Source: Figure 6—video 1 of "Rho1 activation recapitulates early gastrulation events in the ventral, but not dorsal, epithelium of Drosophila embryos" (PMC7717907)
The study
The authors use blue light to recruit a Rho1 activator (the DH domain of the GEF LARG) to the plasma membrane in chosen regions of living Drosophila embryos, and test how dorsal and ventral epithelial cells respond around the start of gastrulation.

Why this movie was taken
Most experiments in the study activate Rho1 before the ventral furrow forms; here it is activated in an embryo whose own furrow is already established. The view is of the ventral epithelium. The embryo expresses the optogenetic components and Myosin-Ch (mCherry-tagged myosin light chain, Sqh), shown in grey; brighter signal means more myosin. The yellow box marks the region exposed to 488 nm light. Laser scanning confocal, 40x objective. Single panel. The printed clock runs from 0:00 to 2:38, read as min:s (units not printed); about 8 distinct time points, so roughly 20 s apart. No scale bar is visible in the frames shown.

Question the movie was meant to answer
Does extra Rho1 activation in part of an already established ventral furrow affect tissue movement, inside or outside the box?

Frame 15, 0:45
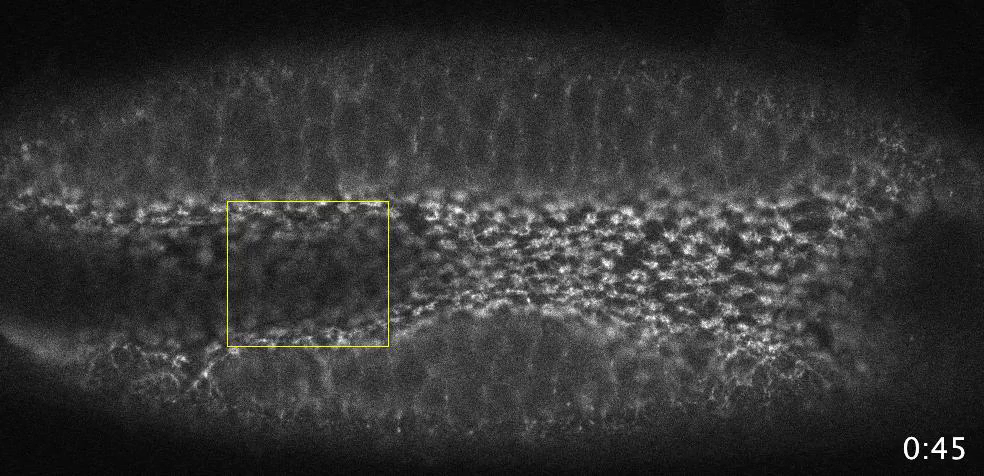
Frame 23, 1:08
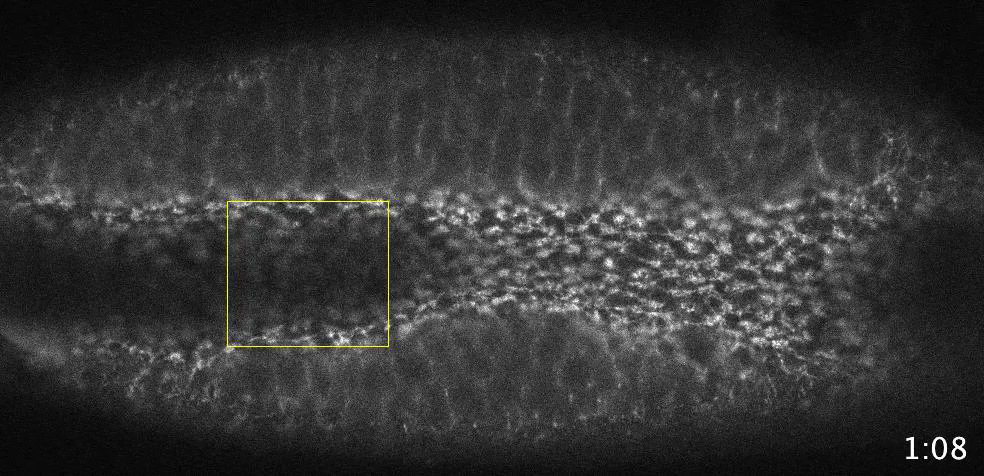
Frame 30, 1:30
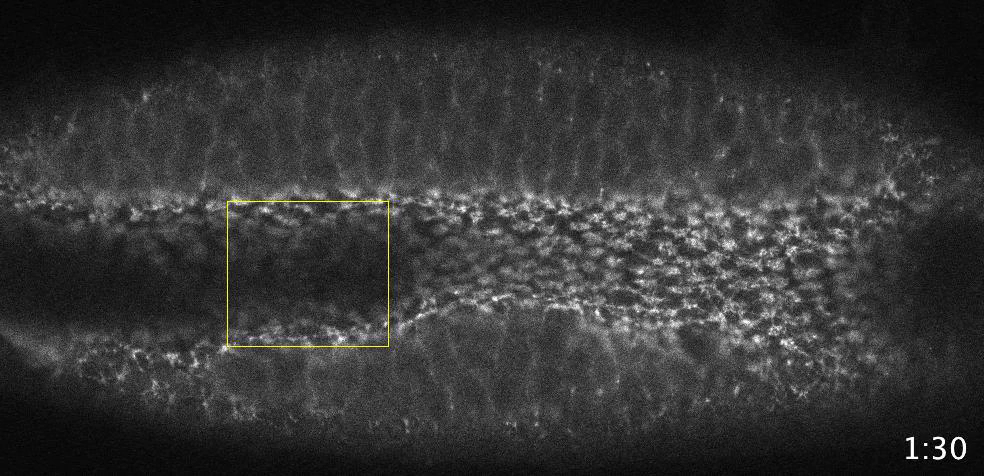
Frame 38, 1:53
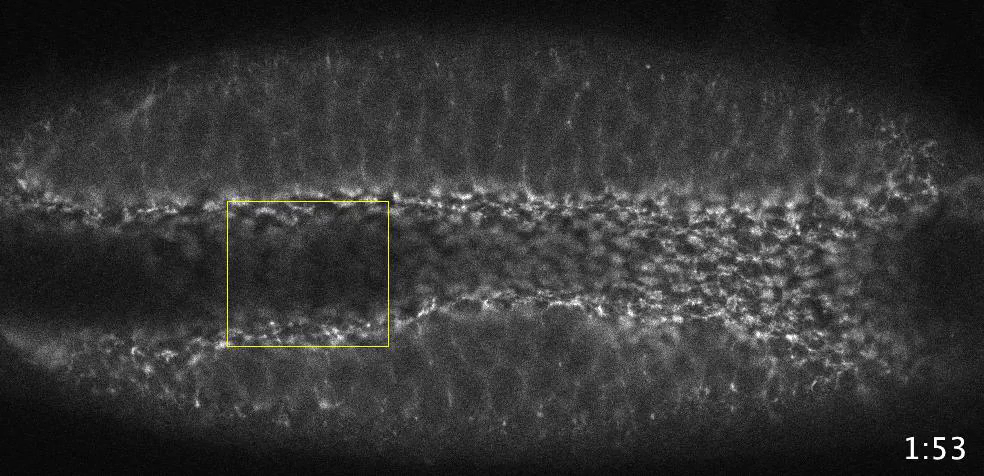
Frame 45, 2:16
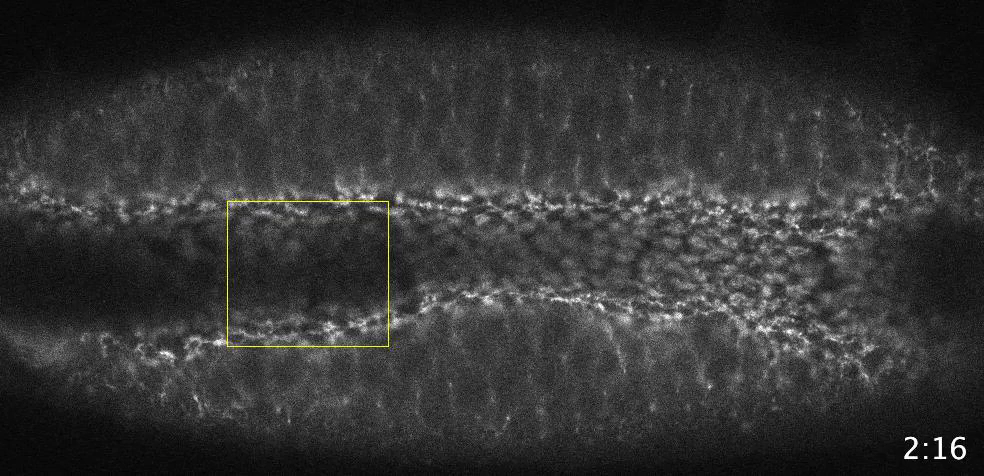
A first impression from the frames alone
A sinking front travels out of the lit region through mesoderm that already holds apical myosin. Midline myosin patches blur in order of distance from the box: first columns at 0:45, more than a box length by 1:30, nearly the whole band by 2:38, with the farthest patch last. The front crosses roughly two box lengths in just under two minutes, slower than the single-interval drop inside the box. Because the unlit cells have strong apical myosin before the front arrives, the moving event seems to be bending, not myosin activation. Mechanical recruitment through adherens junctions would mean local Rho1 activation can trigger neighbours poised near a folding threshold. Natural propagation plus egg curvature could give the same order.

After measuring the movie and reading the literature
Furrow sinking spreads beyond the lit patch
In one fly embryo, after light activates part of its folding belly tissue, the lit part drops inward first and the rest of the fold drops out of focus in order of distance over two minutes, but whether the light causes the distant part is untested and the paper already reports spread beyond the light.

Tests that would decide the cause could not be run: there is no unlit myosin movie, no pre-light series, no depth stack, no moved box and no cut. What follows is one embryo.

The belly mesoderm here already carries strong apical myosin when part of it is lit. The reader saw sharpness lost in order of distance and proposed a folding front released by local Rho1 activation.

The order is real. The movie has eight distinct images. Along the true midline, 9 of 9 blocks outside the box lose contrast in order of distance, from 31 s at x=420 to 140 s at x=740: two box widths in 109 s, about 0.6 um/s. Inside the box the drop takes about 15 s. Bleaching does not explain it. This overturns my first, fixed-strip measurement, which suggested a nearly stationary deep edge and simultaneous blur beyond.

The cause is not shown. A darker level, my proxy for deeper sinking, advances only about 12 um between 0:45 and 2:16, then jumps at 2:38; tissue from x=470 to 610 dims almost together. The lower lip had done most of its closing by 0:45 at 4 of 7 positions, before blurring there, suggesting furrowing was already under way. But at the 3 farthest positions closure was late, which favours a single front, and early closure could itself be light-driven. The far end comes into better focus while tissue shifts away from the box, so geometry may contribute to the order.

I favour, at about 50%, a fast light-linked collapse with a short mechanical skirt, overlapping ordinary furrowing that may be hastened. The box-linked part is supported by both embryos shown in Figure 6, of 3/5 reported. The ordinary part rests on published light-sheet data: undisturbed furrows begin mid-embryo and reach the poles later although myosin forms no wave. A single light-started front remains possible at about 25%. Listed light lasts 1 min 20 s, but recruitment decays over minutes, so later sinking does not prove self-propagation.

The nearest known result is the source paper itself. It states that neighbours outside the box accelerate, marks it on this embryo, and infers force transmission. The 'poised' idea has a later test by Rho1 inhibition. What is left is a speed and later extent from one movie. Measuring midline depth in unlit siblings and with the box moved would separate the explanations.

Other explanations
A. One mechanically recruited front started by light: about 25%. For: 9 of 9 ordered blocks, about 0.6 um/s, cells already carry apical myosin. Against: dark edge advances only 12 um in 91 s, x=470-610 dim together, lips close early at 4 of 7 positions. Untested: unlit control, moved box, cut.

B. Mainly optical (tilt, curvature, focal shift, outward tissue flow): about 15% as the main cause of the distant order, likely a contributor. For: far end comes into focus, tissue shifts outward. Against: box signal falls well below flank (about 33 versus 56), as expected if the plane lies outside the sunken apices; lips stay sharp. It could account for the distant shallow blur, not for the box.

C. Wholly natural progress from the left end: about 10%. For: left end dark at 0:00; unlit embryos show dark notches at both ends in single planes. Against: the drop matches the box; the right notch retreats; second embryo's box is on the other side of the image (orientation unknown).

D. Stray light or spreading Rho1/myosin: unlikely but not excluded; Rho1 is not imaged. For: the paper shows high laser power can activate tissue outside the zone in wing discs. Against: ventral recruitment before furrowing is confined.

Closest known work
Nearest: PMC7717907 (source, opened in passages and figures): same embryo; reports spreading acceleration outside the box and infers mechanical transmission. Left as new: only a speed and later extent from one movie, without proof that light causes it.

PMC9187723 (Fierling 2022, opened): unperturbed furrow forms mid-embryo and propagates to both poles although myosin and constriction do not form a wave. Same: sinking spreads without a myosin wave. Differs: no local light trigger.

PMC8896829 (Guo 2022, opened in passages): optogenetic Rho1 inhibition shows mesoderm is bistable and folds without myosin after a transition. Same: tissue poised to fold. Differs: inhibition; no axial front in the passages read.

PMC6006163 (Izquierdo 2018) and PMC4683098 (Guglielmi 2015): seen only as abstract openings in searches, not opened; local Rho-induced folds, and local inhibition causing global arrest.

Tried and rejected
Bleaching: rejected. My own fixed-strip result, that the deep edge is pinned within 6 um of the box and x=510-590 blur simultaneously: withdrawn as stated after measuring along the true midline; the edge advances 12 um and the blur is ordered. My claim that lips close early everywhere: narrowed to 4 of 7 positions. Upper-lip and width readings in a check hit a search limit and are not used. Registration near the box is dominated by static box lines and not used. Continuation after 1 min 20 s of light as evidence for self-propagation: rejected, recruitment decays over minutes. Which end is anterior is unknown.

